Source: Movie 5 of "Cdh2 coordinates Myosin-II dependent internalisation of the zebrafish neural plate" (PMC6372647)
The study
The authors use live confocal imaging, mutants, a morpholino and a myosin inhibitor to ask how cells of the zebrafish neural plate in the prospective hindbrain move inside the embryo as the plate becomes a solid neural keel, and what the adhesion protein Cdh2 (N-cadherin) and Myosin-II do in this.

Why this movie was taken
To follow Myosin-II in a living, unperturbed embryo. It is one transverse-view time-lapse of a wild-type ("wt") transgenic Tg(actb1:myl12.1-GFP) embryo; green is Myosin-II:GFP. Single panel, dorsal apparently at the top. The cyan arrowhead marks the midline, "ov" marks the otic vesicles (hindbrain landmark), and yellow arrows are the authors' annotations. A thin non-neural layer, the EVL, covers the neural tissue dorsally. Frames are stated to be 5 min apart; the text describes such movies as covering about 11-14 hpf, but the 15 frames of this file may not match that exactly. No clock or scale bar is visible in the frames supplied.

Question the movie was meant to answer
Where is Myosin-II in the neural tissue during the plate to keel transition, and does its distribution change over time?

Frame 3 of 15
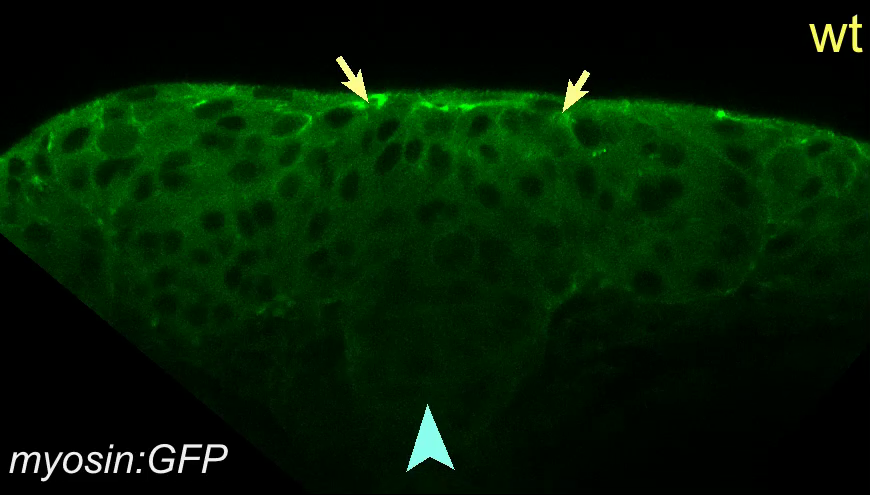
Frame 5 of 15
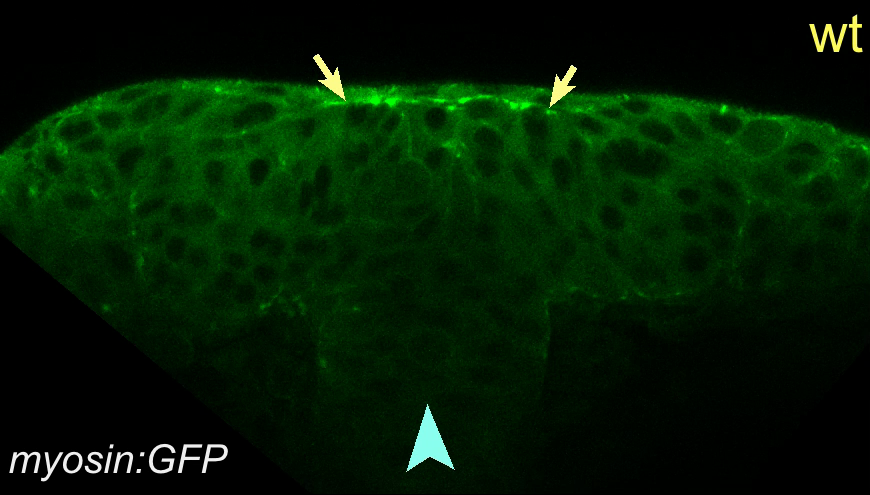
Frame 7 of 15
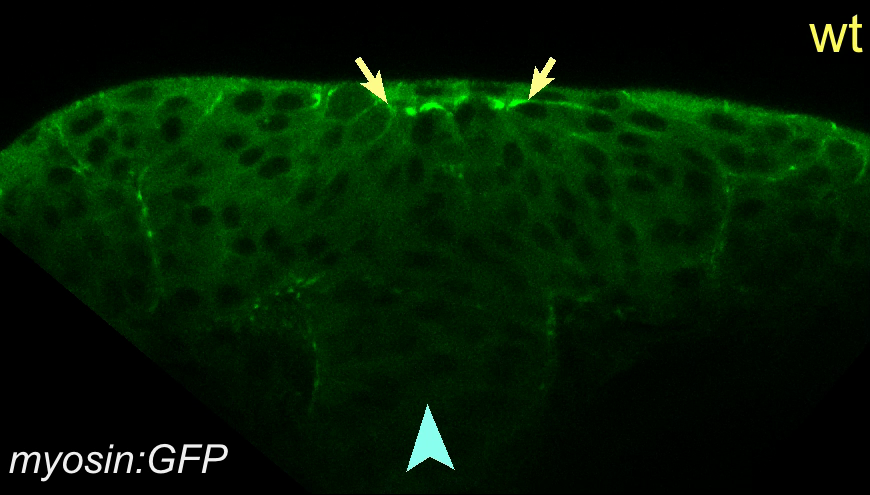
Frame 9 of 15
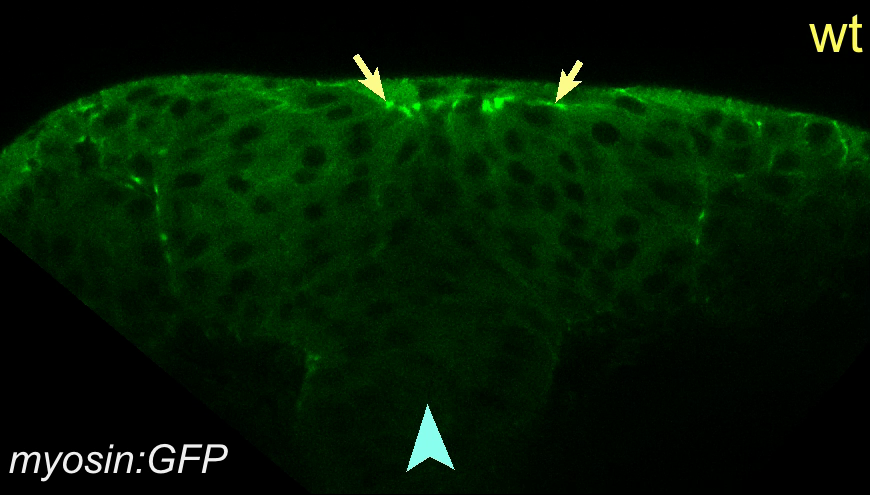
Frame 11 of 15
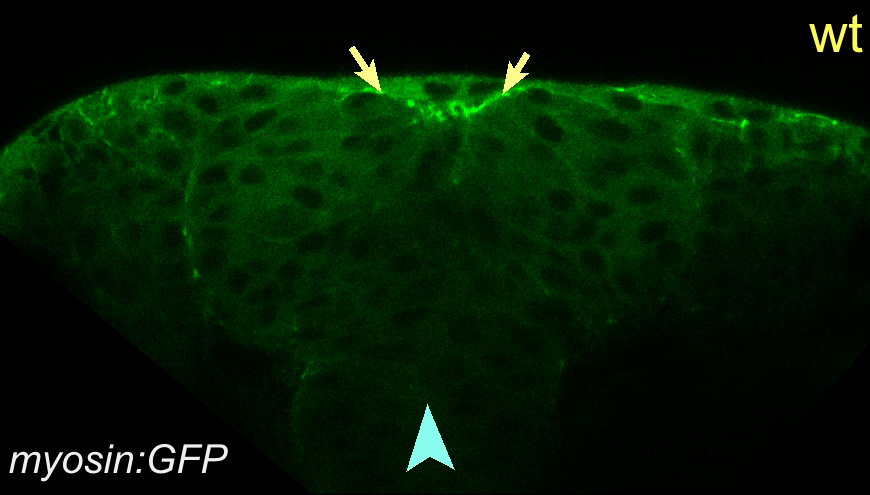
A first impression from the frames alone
A small midline cohort may internalise first, and its departure may leave the gap that splits the myosin into two clusters. Seen: a subsurface myosin focus appears in frame 5. In frame 6 it looks like a column of puncta running down from the surface band. By frame 7 it is weaker and lies deeper, by very roughly one nuclear length from frame 6, at nearly the same mediolateral position. In frames 8-9 the gap between the paired clusters lies at about that position. Inference: the puncta could be the narrowed superficial ends of the first cells to sink, carried inward and then losing myosin. The bilateral clusters would then be the two flanks of an already internalised midline group, not two separate constricting centres. Other work supports the order, since the most medial cells internalise first. My notes described the focus and the paired clusters but did not link them. The bulging midline cell in frame 10 argues partly against every midline cell having left early.

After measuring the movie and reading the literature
Deep myosin spots do not explain the gap
Bright myosin spots really do appear below the surface near the midline of the fish neural plate for three frames, but in this one embryo nothing shows that they mark a group of cells sinking first or that such a departure made the later gap in the surface myosin.

The decisive test, tracking which cells own the deep puncta, cannot be run on this movie: one plane, one label, 5 min between frames. Everything below concerns one column in one embryo.

During keel formation in zebrafish, medial hindbrain cells shrink their dorsal surface with Myosin-II and move inward. The first reader proposed that a subsurface myosin column marks a first midline cohort sinking, whose departure splits the surface myosin.

Seen: a focus at x 457-463 in 3 of 3 frames (5-7), 2.4-3.0 times the local level, joined to the surface in frame 6. It deepens in 1 of 2 intervals (76, 71, 100 pixels). The gap also lies where the reader said: it covers x 460 in 3 of 3 frames 8-10 and 1 of 4 before. Those two results favour the reader, as does the fact that this is the only place where foci recur in three successive frames. Random placement gives such a chain in 16% of trials, so continuity is undecided.

Against the link: subsurface foci are common, 32 in 13 of 15 frames, including off the midline in frame 2 and under the midline in frame 11 after the gap closed. They also occur in the Cdh2 morphant, where orderly midline internalisation fails (counts not comparable). The surface band is already broken in frames 3-6. A dark superficial profile lies at the gap in 4 of 4 frames 7-10, nucleus-like in frames 7 and 10, so the gap is not clearly vacated; whether it is one cell throughout, or partly extracellular space, is unresolved. Neural tissue can hardly be followed between frames, while the EVL can (0.48-0.55 against 0.785), so 'descent' may be three different structures. Drift is excluded by the stationary EVL.

The source paper already states that the most medial cells internalise while lateral ones converge, that constriction is largely cell by cell, and that myosin foci are scattered through the depth. Its Fig. 4a shows bright myosin at the midline itself. A later study with the same reporter reports dynamic foci, commoner at the midline, and a forebrain paper contrasts clustered internalisation there with single-cell internalisation in hindbrain.

My reading, inferred: transient cortical foci sampled by successive sections, beside a fluctuating band. Ingression of one or two cells remains possible. The cohort and its role in the gap are untested and not supported.

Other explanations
1) First-sinking midline cohort leaves the gap (first reader), about 8%. For: 1 of 1 column, one deepening step, gap at x 460 in 3 of 3 later frames. Against: deepening in only 1 of 2 intervals; band gaps already present; a dark superficial profile at the gap in 4 of 4 frames 7-10; bright signal continuous by frame 11; published constriction is largely cell by cell. The number of cells cannot be counted.
2) One or two individual cells ingressing there, without explaining the gap, about 18%. For: column and step; individual cells are known to lose their dorsal surface (Fig. 2b). Against: no outline, no tracking.
3) Division-related myosin, about 9%. For: pale rounded profiles without a dark nucleus next to the focus in frames 5 and 6. Against: no furrow or daughter pair resolved.
For the gap alone (untested): a less constricted superficial cell between two constricted groups, or extracellular space, which a later electron microscopy study finds between EVL and midline plate at 12 hpf. An EVL border lies there throughout, also in frames without the gap, so it explains nothing by itself.

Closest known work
Nearest: PMC6372647 (source, opened): same movie; medial-first internalisation, dorsal medial myosin, puncta through the depth. Left as new: only the untested link from this one column to the gap.
PMC12509490 (opened, passages): same transgene, dorsal view, 6 s frames; dynamic foci, more frequent and longer lasting at the midline; space opens between EVL and plate at the midline. No column-then-gap sequence in the passages read.
PMC7846805 (opened, passages): forebrain medial hinge cells internalise as a cluster; contrasts this with individual internalisation in hindbrain.
PMC10659374 (opened, passages): medial apical myosin patches in constricting midline cells, future forebrain; one midline zone, not two flanks.
PMC10171865 (abstract in search only): mouse primitive-streak cells constrict apically and ingress asynchronously.

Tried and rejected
Blob detector with a fixed SD threshold: confirmed the focus but counted surface signal at depths 41-50, so replaced by a ratio to local median.
Patch matching without a control: uninformative; repeated with EVL control and wrong-place null.
Three-frame chain test: 3 overlapping chains, all at the frame 5-7 focus; null chance 16%; inconclusive.
Same detector on the morphant: 201 foci in 17 of 17 frames, but pixel scale was guessed, more of its medial zone is unconstricted, and many lie in the thick surface band, so counts are not compared with wild type; only the presence of foci is used, with columns judged by eye.
First run of these tests printed nothing and is not used.
Summed surface profiles mix in EVL signal. My first report said the gap overlapped x 460 clearly only in frames 8 and 10; by the measured limits it does so in 8, 9 and 10, and this is corrected. I also called the frame 8 profile a cell; that is now left open.
Movies 2, 4, 6 and 8 not opened: by their legends nuclear, segmented or non-myosin.

